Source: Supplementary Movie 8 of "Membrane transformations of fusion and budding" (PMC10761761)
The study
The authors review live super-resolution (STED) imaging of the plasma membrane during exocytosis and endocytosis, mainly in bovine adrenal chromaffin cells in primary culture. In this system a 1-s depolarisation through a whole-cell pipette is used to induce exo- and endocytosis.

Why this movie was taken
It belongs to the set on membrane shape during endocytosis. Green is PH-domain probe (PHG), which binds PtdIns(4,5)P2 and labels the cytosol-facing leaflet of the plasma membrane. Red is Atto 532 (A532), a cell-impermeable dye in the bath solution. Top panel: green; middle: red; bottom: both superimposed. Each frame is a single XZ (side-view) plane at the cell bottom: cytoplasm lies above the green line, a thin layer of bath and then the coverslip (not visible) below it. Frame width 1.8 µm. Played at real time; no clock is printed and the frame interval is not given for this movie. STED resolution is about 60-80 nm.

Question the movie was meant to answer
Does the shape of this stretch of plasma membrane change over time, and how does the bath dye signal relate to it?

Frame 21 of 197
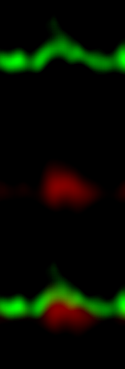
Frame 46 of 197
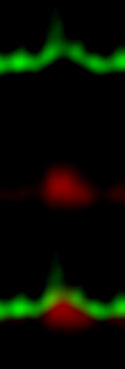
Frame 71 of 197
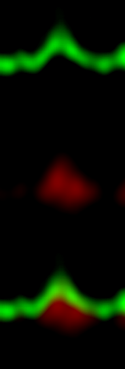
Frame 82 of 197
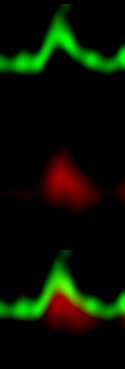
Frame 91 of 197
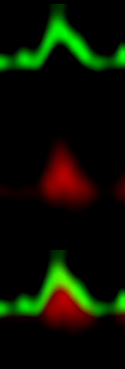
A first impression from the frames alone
Membrane spikes come and go before height is held, as if by a pull-slip-hold ratchet. PHG spikes are seen at frames 17-21, 29 and 45-46 while the dome beneath repeatedly returns close to its earlier shape (frames 23, 34, 40, 51). Later the spike is nearly continuous and the pit no longer relapses (frames 79-91). In my earlier notes the underside rises in unequal steps (around frames 56-62 and 82-85). Spikes on growing Λ profiles, with actin and dynamin, are known from earlier work. The possible novelty is the order at one site: failed pulls first, retention later. My inference is that pulling and holding are separate processes, with holding recruited later, for example by filament bundling, a scaffold or lower local tension.

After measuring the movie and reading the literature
Known flickering membrane spikes; no ratchet shown
In one movie, a thin spike of membrane flickers on top of a growing inward fold of the cell surface, as the authors already described, and I found no drop in back-slips once the fold is tall and no consistent link between single spikes and growth.

The tests that would decide the proposed mechanism cannot be run: this movie has no actin or dynamin channel, no neighbouring planes, and it is one event. Cause is therefore untested.

After strong stimulation, a patch of chromaffin-cell membrane folds inward from a low dome to a tent. The first reader saw thin spikes on its crest come and go before the fold 'held', and proposed failed pulls followed by a separately recruited holding step.

The spikes are there. Signal well above the crest appears in six bouts between frames 19 and 56 and is nearly continuous from 59; the same row away from the fold never exceeds one grey level. Spikes lean, fork and shift. From about frame 82 they mostly leave the panel.

A late change to holding is not shown. The underside rises from about 145 to 520 nm along one sigmoid with constant scatter of about 22 nm. Reversals of at least 30 nm number 6 before frame 79 and 9 after, 7.7 and 7.6 per 100 frames; cut-offs of 20, 40 and 50 nm agree. Halving the late scatter would have left two late reversals. One variant, a stricter edge, does fall from 11.5 to 7.6; the bath-dye apex rises from 6.4 to 10.1. Two striking relapses coincide with label dimming or a crest gap.

The tie between single spikes and growth is unproven. No lag between -4 and +6 frames correlates, though coupling of 10 nm per spike frame would often be missed. The green edge is higher after 4 of 6 bouts, mean +26 nm against +12 expected, p=0.10, or 0.025 by a weaker post hoc test. The bath-dye apex shows 0 nm and 3 of 6. I do not count this as support, but it lowers my confidence.

Movie 11 shows spikes flickering on a fold already tall. Its fold rises in frames 5-11 without a connected tall spike, but faint spots at the panel top in frames 9-10 mean one may have been missed. Movie 12 has small nubs and ends early; Movie 9 starts folded.

The flicker is known. Fig. 5bI shows it; Fig. 6 has no such step. The 2022 study says spikes 'transiently appeared and disappeared' in 38 of 79 events, and that missed ones may be short-lived or out of plane. Title and abstract searches gave no pull-slip-hold account for this system.

Left over: in this one event the spike becomes persistent before the mid-point of the rise. I commit to known transient spikes on a smoothly growing fold, at about 75%.

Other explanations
1. Pull-slip-hold ratchet with a separately recruited hold: about 0.07. For: spike occupancy rises with height; green height is greater after 4 of 6 bouts; the 60-grey reversal rate falls. Against: no fall on the main edge at any of four cut-offs, and a rise on the red apex; residual SD constant; the red apex shows no gain across bouts. Needed tests not possible here: actin and dynamin with PHG at this site, timed block, many events.
2. Spike present longer but swaying out of plane: about 0.4 as the main cause of the gaps. For: leaning, forking, lateral shift; one fixed Y plane. Against: recurrence near the same columns; cannot be tested without adjacent planes.
3. Real short-lived tubules, as the 2022 authors favour: about 0.45, can co-exist with 2. For: Lifeact filaments on such spikes in that paper; small nubs near an actin spot in Movie 12. Against: no direct test here.
4. Artefact: about 0.05 for the spikes (off-site maximum 1 grey level); likely for parts of single relapses where PHG dims or gaps.
5. Sustained pulling alone: spike becomes steady around the fast rise; compatible with the data, causation untested.

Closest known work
Nearest, opened in passages (its figures could not be viewed): PMC9237132, Shin et al. 2022. Same: 'thin tube-shape or spike-like protrusions of ~100–500 nm transiently appeared and disappeared at the growing Λ's tip', 38 of 79 flat→Λ events; height against time plotted (Fig. 1c,d); actin and dynamin on spikes; rising fitted pulling force; dynamin proposed to bundle actin; Λ and Ω stay 'without reversing back to flat membrane'. Left as new: only the frame-by-frame bout timing at this one site, which shows no ratchet.
PMC10761761 (source, opened in passages): reuses the data.
Abstracts only, not opened: PMC7403717 (ratcheting of tissue constriction by spectrin); PMC10055380 and PMC10406613 (endocytic myosin: motor versus clamp, yeast); PMC9217951 (actin at stalled clathrin sites).

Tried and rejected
Step-like growth: largest 3-frame rise 80 nm lies within the smooth-plus-noise null (median 86). Spike-triggered gain over 3, 5, 8 frames: 13.9 vs 6.6, 18.2 vs 13.8, 26.6 vs 23.1 nm, p=0.24, 0.62, 0.48. Lag correlation: none, power 0.16-0.88. Bout gain: green edge p=0.10 or 0.025, red apex p=0.82 or 0.95. Fewer late reversals: mixed across edges, none on the main edge; simulated retention is detected. Red apex residual SD rises rather than falls late (1.45, 2.40, 2.98 px). Movie 11 as a clean counterexample: I first read it so, but gain 20 shows faint detached spots at the panel top in frames 9-10, so it is only weak evidence. Duplicate frames: none.

